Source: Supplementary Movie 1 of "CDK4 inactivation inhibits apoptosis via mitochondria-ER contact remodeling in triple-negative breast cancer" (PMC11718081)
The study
The authors compare human MDA-MB-231 triple-negative breast cancer cells with normal CDK4 (CDK4-WT) and cells in which CDK4 was knocked out by CRISPR (CDK4-KO). They study growth, cell death, mitochondria, mitochondria-ER contacts, calcium and metabolism.

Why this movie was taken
It belongs to the live-imaging part of the work on mitochondrial shape and dynamics. This file shows the CDK4-WT cells, the control for a matching CDK4-KO movie; no drug treatment is mentioned. Single greyscale panel, label-free, taken on a Nanolive 3D Cell Explorer-fluo; there is no fluorescent marker, and contrast comes from differences in refractive index. No structures are labelled in the frames. The supplement states 45 frames, one every 2 min, but the file holds about 90 frames and the related figure uses time points in seconds (0, 90, 180 s), so the real timing is uncertain. No clock or scale bar is printed.

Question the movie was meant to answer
What does the mitochondrial network look like in living CDK4-WT cells, and does its shape change over time?

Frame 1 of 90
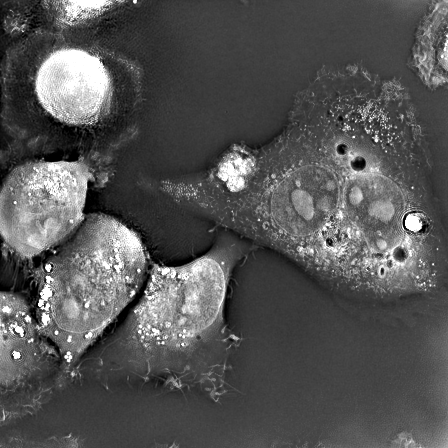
These are MDA-MB-231 cells with normal CDK4, the kinase that works with cyclin D to push cells through G1; the study asks whether it also shapes mitochondria. Mitochondria normally form a network remodelled by fission (DRP1), fusion (mitofusins, OPA1) and transport along microtubules, at sites often marked by ER contact. This untreated control should show how much that network changes on its own. Contrast comes from refractive index, so organelle identities rest on shape and density.

The large cell is well spread and appears binucleate: two nuclei with smooth envelopes and prominent nucleoli share one cytoplasm with no visible border between them. Its thin cytoplasm holds fine short threads and dots, probably mitochondria, though the smallest could be other vesicles. Dense granules crowd the cleft between the nuclei, probably a centrosomal zone rich in lysosomes and Golgi, while the low-index round vacuoles are probably fluid-filled, such as macropinosomes. The neighbouring cells are thicker and more compact, and carry very dense round bodies, most likely lipid droplets; their depth hides individual mitochondria. Fine filopodia or retraction fibres fringe their edges. One cell has rounded into a dense sphere, consistent with mitosis or with dying; a single frame cannot separate these.

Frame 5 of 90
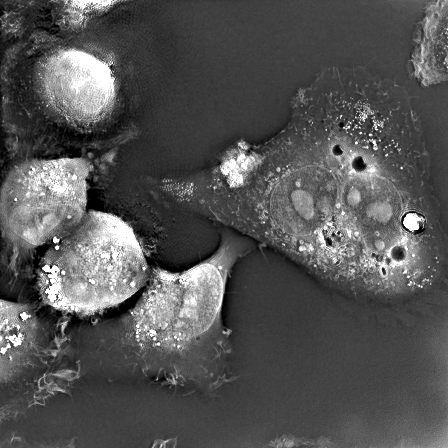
One cell in the compact cluster pulls in its pointed tail and rounds up, while the binucleate cell keeps its overall shape. The tail shortens through frame 3 and is gone by frame 4, leaving a thick, convex edge and thin fibres outside it. Those fibres are probably membrane tethers still stuck to the substrate, which would fit actomyosin contraction combined with release of rear adhesions. Its lipid droplets are gathered to one side. Its nuclear envelope can be followed through frame 4 and then fades, but a pale nucleolus is still faintly visible at frame 5. The nucleus therefore probably remains intact and is being veiled by thicker cytoplasm; very early mitotic entry is possible but has less support.

The dense sphere loses its smooth, round outline, shows more internal texture and spreads a thinner skirt on one side, but mitosis and death still cannot be separated.

In the binucleate cell, the outer lamella, heavily frilled in frame 1, loses some of its folds, and granules and fine threads behind it rearrange while nuclei and vacuoles stay nearly fixed. That fits a settled cell body with a moving actin margin and organelle transport. Single mitochondria cannot be followed between frames, so fission or fusion is not shown.

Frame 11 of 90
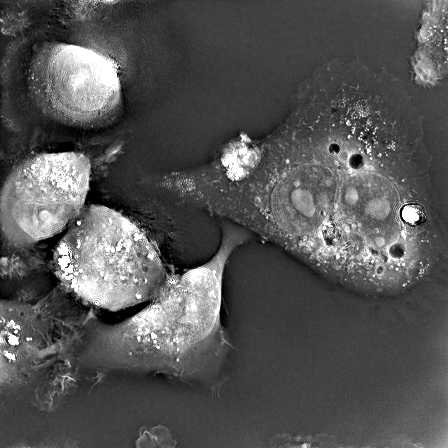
The compact cells keep remodelling their shape and adhesions while the binucleate cell's nuclei stay anchored. The cell that withdrew its tail stays thick: it tapers toward its neighbour, with its lipid droplets still on the trailing side. Its nucleolus remains faintly visible to frame 7 and is then lost in dense granular cytoplasm, so contraction and migration are at least as likely as mitotic entry. Small low-index vacuoles become clear in it from about frame 8, perhaps by fluid uptake or by moving into focus.

The adjoining cell's lamella, already spread beneath the cluster, becomes smoother as its small surface folds subside. A crescent gap opens between it and the thick cell, so the two are separating there except for a short tether, while its process against the binucleate cell holds. The dense sphere becomes more angular and shows a rounded internal contour with a dense centre. This could be a nucleus and nucleolus, but the contour is about as wide as the original sphere, so it may be the thick cell body ringed by a newly spread, thinner skirt. Either reading suggests a loosely attached cell that is partly respreading.

In the binucleate cell, the free margin below the nuclei begins to draw in, leaving faint finger-shaped tracks on the substrate, probably where adhesions were released. Threads and granules shuffle but stay short and dispersed, with no visible network-wide collapse or elongation.

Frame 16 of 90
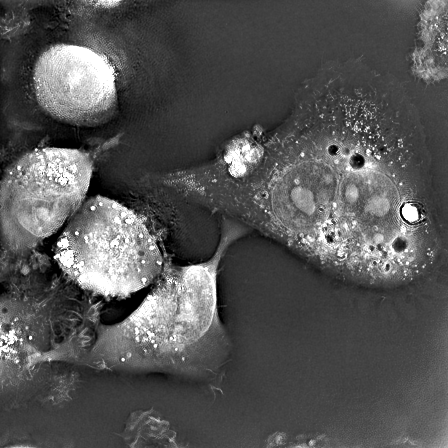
The cell that lost its tail contracts again: its tapered outline becomes nearly round by frame 16, with short fibres fringing more of its edge, probably tethers left as adhesions release. Its dense droplets, though still clustered on the old trailing side, now also dot the rim around a granular centre. No nuclear envelope can be made out, so my earlier leaning toward contraction over mitotic entry was too strong: mitotic cells in culture also stay attached by retraction fibres as they round [PMC7423972]. Without a visible chromosome plate, both remain possible. The isolated dense cell draws its thin skirt partly back in and its internal contour fades, so that contour was not a lasting sign of an interphase nucleus.

The adjoining cell draws the far end of its lamella into a narrow process toward the droplet-rich cell beyond, while keeping its contact with the binucleate cell.

In the binucleate cell, outer granules spread into a looser fan, consistent with cytoskeletal transport. The granules at the tip of its tapered arm keep the wedge-shaped packing they have had since frame 1, probably held there by the narrowing of the arm or by local anchoring. Behind that wedge, separate fine, wavy threads, the best candidates for mitochondria, stay short and scattered. The free margin below the nuclei continues to draw in.

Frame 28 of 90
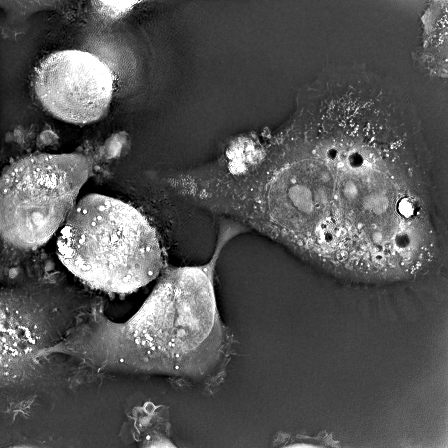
The droplet-rich cell that rounded up holds its shape: it stays a compact ovoid through frame 28, its rim smoother and its fringe of fibres sparser, which fits sustained cortical actomyosin tension and fewer substrate attachments. Dense droplets remain scattered through it, apart from the old trailing cluster, and no nuclear envelope is visible. Such lasting rounding makes mitotic entry somewhat more plausible than passing contraction, but without a chromosome plate or furrow it is unproven. Its upper neighbour keeps a clear nucleus and nucleolus and stretches a thin, organelle-poor wedge of cytoplasm toward its process, whose tip swells into a rounded knob by frame 28, probably a ruffle or bleb.

The cell bridging to the binucleate cell keeps that contact, but the bridge thins and its lamella's free corner draws in slightly and ruffles.

The binucleate cell has retracted its lower margin by about one-sixth of a nuclear width since frame 1, leaving finger-shaped tracks on the substrate; release of trailing adhesions under contraction would fit. Among its outer granules, dots and short, curved threads lie mixed together, as they have from the start. Their lengths show no consistent rise, so neither mitochondrial elongation nor fusion is shown. The wedge of granules in the tapered arm persists.

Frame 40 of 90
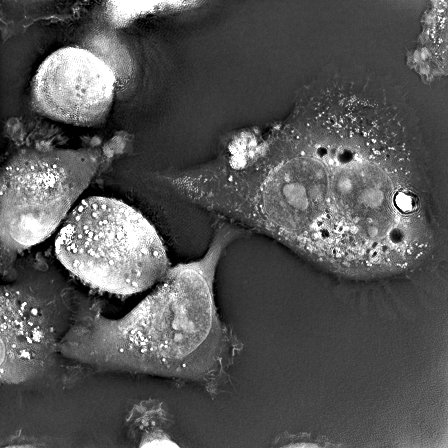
The rounded droplet-rich cell reorganises its interior without dividing. Its packed droplet cluster loosens from about frame 32, and by frame 40 many separate droplets fill that half of the cell, probably through motor-driven transport or cytoplasmic flow, although a focus shift could add to the effect. The cell tapers slightly toward the bridging cell, and still shows no chromosome plate or furrow. Mitosis therefore remains unproven, and prolonged contraction is just as plausible.

The bridging cell redistributes its attachments. It withdraws the thin process that pointed toward the droplet-rich cell beyond, leaving a blunter tip, while its bridge to the binucleate cell thickens, reversing the earlier thinning. Adhesion release at one end, with cytoplasm moving into the other, would fit. The isolated dense cell flattens on one side, and its small low-index vacuoles become distinct. A smooth, rounded lobe also grows denser against its flank; it could be a bleb of this cell or a neighbour moving into the plane.

In the binucleate cell, dots and short threads remain mixed at the periphery, with no consistent change in length, so the presumed mitochondria are still short. More small vacuoles and ring-like vesicles appear among the granules beside the nuclei, perhaps from endocytic traffic.

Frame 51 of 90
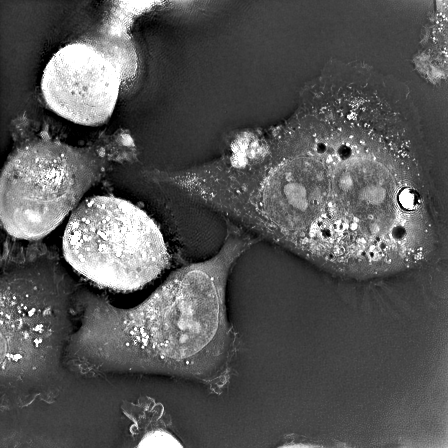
The droplet-rich cell loosens its contact with the bridging cell: a narrow gap opens between them from about frame 48, crossed by short fibres, while a corner of the rounded cell still points at the bridging cell and is only blunted by frame 51. Sustained cortical contraction against a remaining tether would fit. The cell also grows optically denser while its outline hardly changes; water loss or thickening could each cause this. Its droplets regroup into small clumps from about frame 44, so the loosening at frame 40 was probably shuffling or a focus effect rather than lasting reorganisation. There is still no chromosome plate or furrow.

The bridging cell blunts its free end into a ruffled corner, while its foot on the binucleate cell broadens, extending the earlier shift in attachment. The neighbour's knob keeps changing shape and fringe, favouring an actin-driven ruffle over a simple bleb.

The binucleate cell's thin lamella, smooth for some time after its early frilling, begins to ruffle again, showing renewed actin activity in an existing margin rather than a new protrusion. Some outer granules gather into clumps, and the wedge in its arm becomes sparser, consistent with transport. Its threads stay short and scattered, with no resolved fission or fusion.

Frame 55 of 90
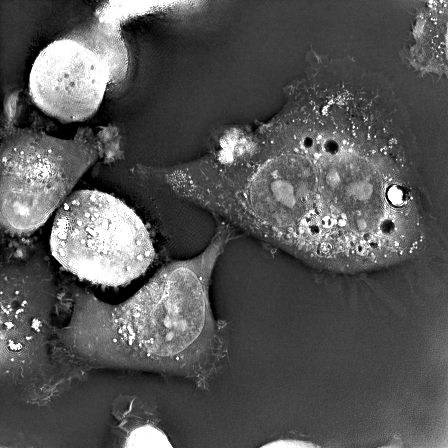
Actin-rich margins are the most active part of the system in this interval, while the cell bodies and nuclei hold their places. The upper neighbour's knob loses its dense tip and unfolds by frame 53 into a frilled, spiky sheet, while a second fold rises along its opposite margin. This strengthens the actin-ruffle reading, and such folds could feed macropinocytosis, though no engulfment is seen. The flat droplet-rich cell also throws up a folded ruffle.

The bridging cell's foot on the binucleate cell frays into thin strands and narrows, so its earlier broadening did not last; adhesions there are probably still turning over. The rounded cell's corner sharpens again toward the bridging cell at frames 53-54, with fine fibres at its tip, then blunts by frame 55. A tether that is pulled tight and then yields would explain this. Its droplets are more distinct, still without a chromosome plate or furrow.

In the binucleate cell, the arm's granule wedge compacts into a rounded cluster by frame 55, and the outer clump packs into a dense, curved aggregate, probably through local transport. Ring-like vesicles near the nuclei become clearer, perhaps endolysosomes or a focus effect. Its presumed mitochondria remain short and scattered.

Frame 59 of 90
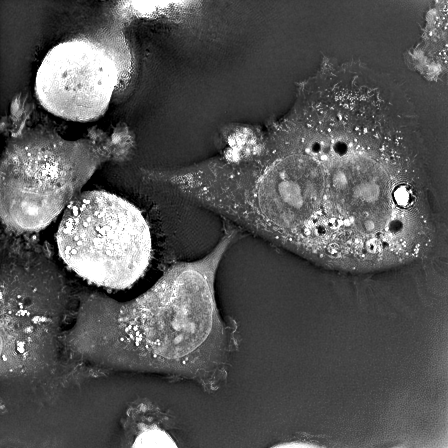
The droplet-rich rounded cell contracts further. The blunt corner it still had facing the bridging cell is drawn in through frames 57-58, leaving a nearly circular outline with fibres around its edge. Its droplets bunch on the side against the upper neighbour, while the opposite pole stays dense and largely droplet-free, with a faint curved border. That could be a nucleus or just thick cytoplasm, so mitosis remains unproven.

Ruffles keep cycling. The upper neighbour's frilled sheet folds into a compact knob by frame 57, then opens again, which fits repeated actin assembly and collapse. The flat cell's fold is less distinct by frame 59. The bridging cell's ruffles curl up along its free side, and its foot stays a narrow, stranded stalk.

The binucleate cell's thin lamella now bears upright, spiky folds, probably where protrusion fails to adhere. Its outer granule clump disperses, and its arm cluster stretches back into a streak, so the compaction at frame 55 was temporary. Its presumed mitochondria stay short and scattered.

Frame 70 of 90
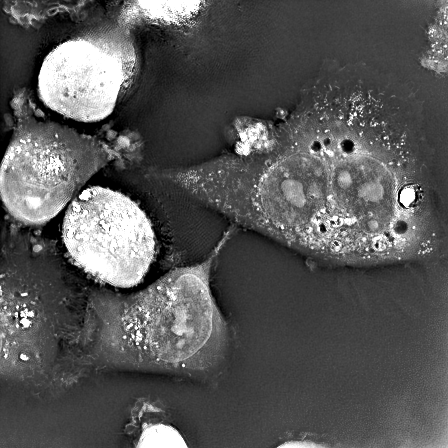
The bridging cell is giving up attachments on both sides. Its stalk to the binucleate cell thins to a narrow strand by frame 70 but does not break, while the lamella facing the flat droplet-rich cell draws back, leaving fibres across the widened gap. Its free-edge ruffles subside too, which fits adhesion release and weaker protrusion. Its nucleus remains intact.

The rounded cell becomes slightly oval again and optically denser, with little change in outline. Its larger droplets pack into a tight cluster against the upper neighbour by frames 66-70, and the rest look finer. There is still no chromosome plate or furrow, but the cell is now dense enough that a plate could be hidden.

The upper neighbour's knob opens into several rounded lobes, so blebbing may accompany the ruffling I favoured earlier. A long frilled margin of another cell also enters the field beyond the isolated dense cell.

In the binucleate cell, the upright folds fade into a thin, smoother lamella. The lower margin goes on retracting and is now nearly straight, with old tracks left beyond it, which fits a tensed trailing edge. The faint small vacuole between the two upper ones, present on and off since about frame 16, now stands out. Its arm wedge thins into fine dots and its outer granules clump again, while the presumed mitochondria remain short and scattered.

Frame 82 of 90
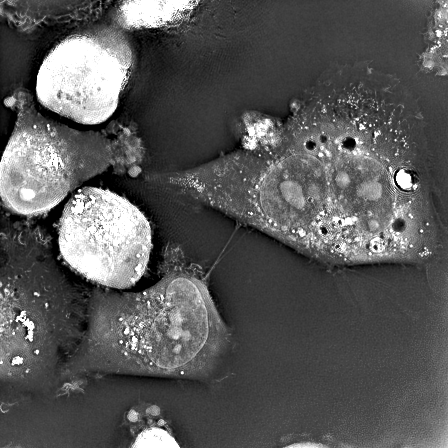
The bridging cell withdraws almost all cytoplasm from its contact with the binucleate cell. Its stalk narrows steadily from frame 74 and by frame 82 is two fine, taut strands, still unbroken; these are probably retraction fibres left under tension as the cell body pulls back. Protrusion has shifted rather than stopped, because the small ruffle that flickered earlier on its margin facing the rounded cell now grows and spreads.

The rounded droplet-rich cell loosens its tight droplet cluster into clumps, and small droplets line its side. The droplet-poor pole now shows smooth, faintly bordered areas, perhaps a nucleus excluding droplets. That would favour interphase contraction over mitosis, but the border is too indistinct to settle it.

The upper neighbour's knob alternates between frilled and lobed forms, ending with a round, bleb-like tip, so ruffling and blebbing probably coexist.

The binucleate cell raises spiky folds on its lamella again while its lower margin pulls in further, about a third of a nuclear width from where it began, and becomes a taut, straight edge. The opposite sides therefore behave like a ruffling front and a retracting rear. A highly refractive round body beside its second nucleus, nearly stationary until now, starts to move along the nuclear edge toward the lamella; it may be an engulfed particle or one carried on the surface. Granules regather in the arm tip. The threads remain short and scattered, with no lasting network change or resolvable fission or fusion.

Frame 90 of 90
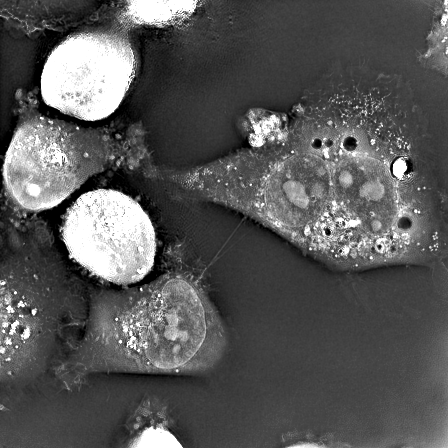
The cluster ends the movie contracted but undivided. The rounded cell's droplet clump against the upper neighbour breaks up by frame 86, and much of the cell becomes uniformly dense, so the faint areas I took as a possible nucleus are largely lost. Mitotic rounding usually brings osmotic swelling [PMC7423972], whereas this cell grows denser within a nearly constant outline, which leans toward contraction or condensation; its height is unknown, and this density could hide a chromosome plate. Mitosis therefore stays unproven, and no furrow has formed. The isolated dense cell keeps its outline, but its thinner flank becomes as dense as the rest, as if cytoplasm fills or thickens there.

The upper neighbour's knob switches between frilled sheets and round lobes within a frame or two, and small lobes bud from its opposite margin, supporting coexisting ruffling and blebbing. The bridging cell's two retraction fibres still hold, so withdrawal has stalled short of detachment. The flat cell's droplet clumps scatter, probably by transport.

In the binucleate cell, the lower margin ends slightly concave between its remaining attachments, as expected of an edge under tension. The refractive body moves further along the second nucleus toward the lamella, while the nuclei stay put. Outer granules lie in a loose, net-like patch, much like their earlier arrangements, and the arm's granules loosen. The presumed mitochondria stay short and dispersed: this control shows continual local rearrangement but no lasting change in network shape, and resolves no fission or fusion.

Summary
These untreated CDK4-WT cells combine stable nuclei with a restless periphery. Actin assembly probably drives protrusion, contractility and adhesion turnover reshape the cell bodies, and cytoskeletal transport probably moves the organelles. Real time is uncertain, so I give frames.

The droplet-rich cell in the cluster loses its tail by frame 4, rounds by frame 16 and stays compact to frame 90, without a visible chromosome plate or furrow. It grows steadily denser while its outline hardly changes. The bridging cell draws in the process pointing toward the flat droplet-rich cell by frame 40. Its foot on the binucleate cell broadens by 51, narrows by 55-59, and is reduced to two fine strands by 82-90. The upper neighbour's process ruffles and lobes from the first frames and swells into a knob by about frame 28.

The binucleate cell stays spread, with both nuclei and nucleoli intact, but it is not static. Its lamella is frilled at frame 1 and again around 51-62 and 82, while the opposite margin retracts by about a third of a nuclear width and becomes a taut, straight edge that leaves tracks on the substrate. Its granules repeatedly cluster and disperse, while its larger vacuoles persist beside the nuclei.

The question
The movie answers this partly. In the thin binucleate cell, the presumed mitochondria appear as short, wavy threads spread through the cytoplasm, clearest in the tapered arm, not as one long connected network. The brighter dots that fan out at the periphery and fill the arm tip are probably granules of another kind. Threads and granules move continually, but thread length shows no consistent rise or fall, and no lasting collapse, elongation or fragmentation is evident.

This shortness is unlikely to be only a limit of the method, because the matching CDK4-KO movie, taken the same way, shows long, curving threads in thin cytoplasm. One readable WT cell, which is also binucleate, cannot establish that CDK4 causes the difference. Without a mitochondrial marker some threads and dots may be other organelles, single fission or fusion events are not resolved, and thick cells hide their mitochondria.

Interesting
1. One cell rounds by frame 16 and remains undivided and increasingly dense at 90. This could be slow or stalled mitosis, sustained contraction, or early death. Rounding and rising density are clear; the cause is not, and the density could hide a chromosome plate. A DNA dye with a tubulin reporter, plus a caspase or membrane-integrity dye, would separate these, and a myosin inhibitor would test contractility.

2. Two thin strands still join the bridging and binucleate cells after the cytoplasm withdraws (frames 82-90). Retraction fibres are most likely, since the strands form as the stalk thins, but an open nanotube is possible. I am confident they persist and unsure whether they are open. Membrane and actin labels with dye or labelled-mitochondria transfer would test this.

3. Two nuclei share one cytoplasm throughout, with no visible border. Failed cytokinesis or cell fusion could explain it. Binucleation is likely, but its origin is unknown. Long-term lineage imaging with nuclear and membrane markers would show it, and scoring WT and KO cultures would test a CDK4 link.

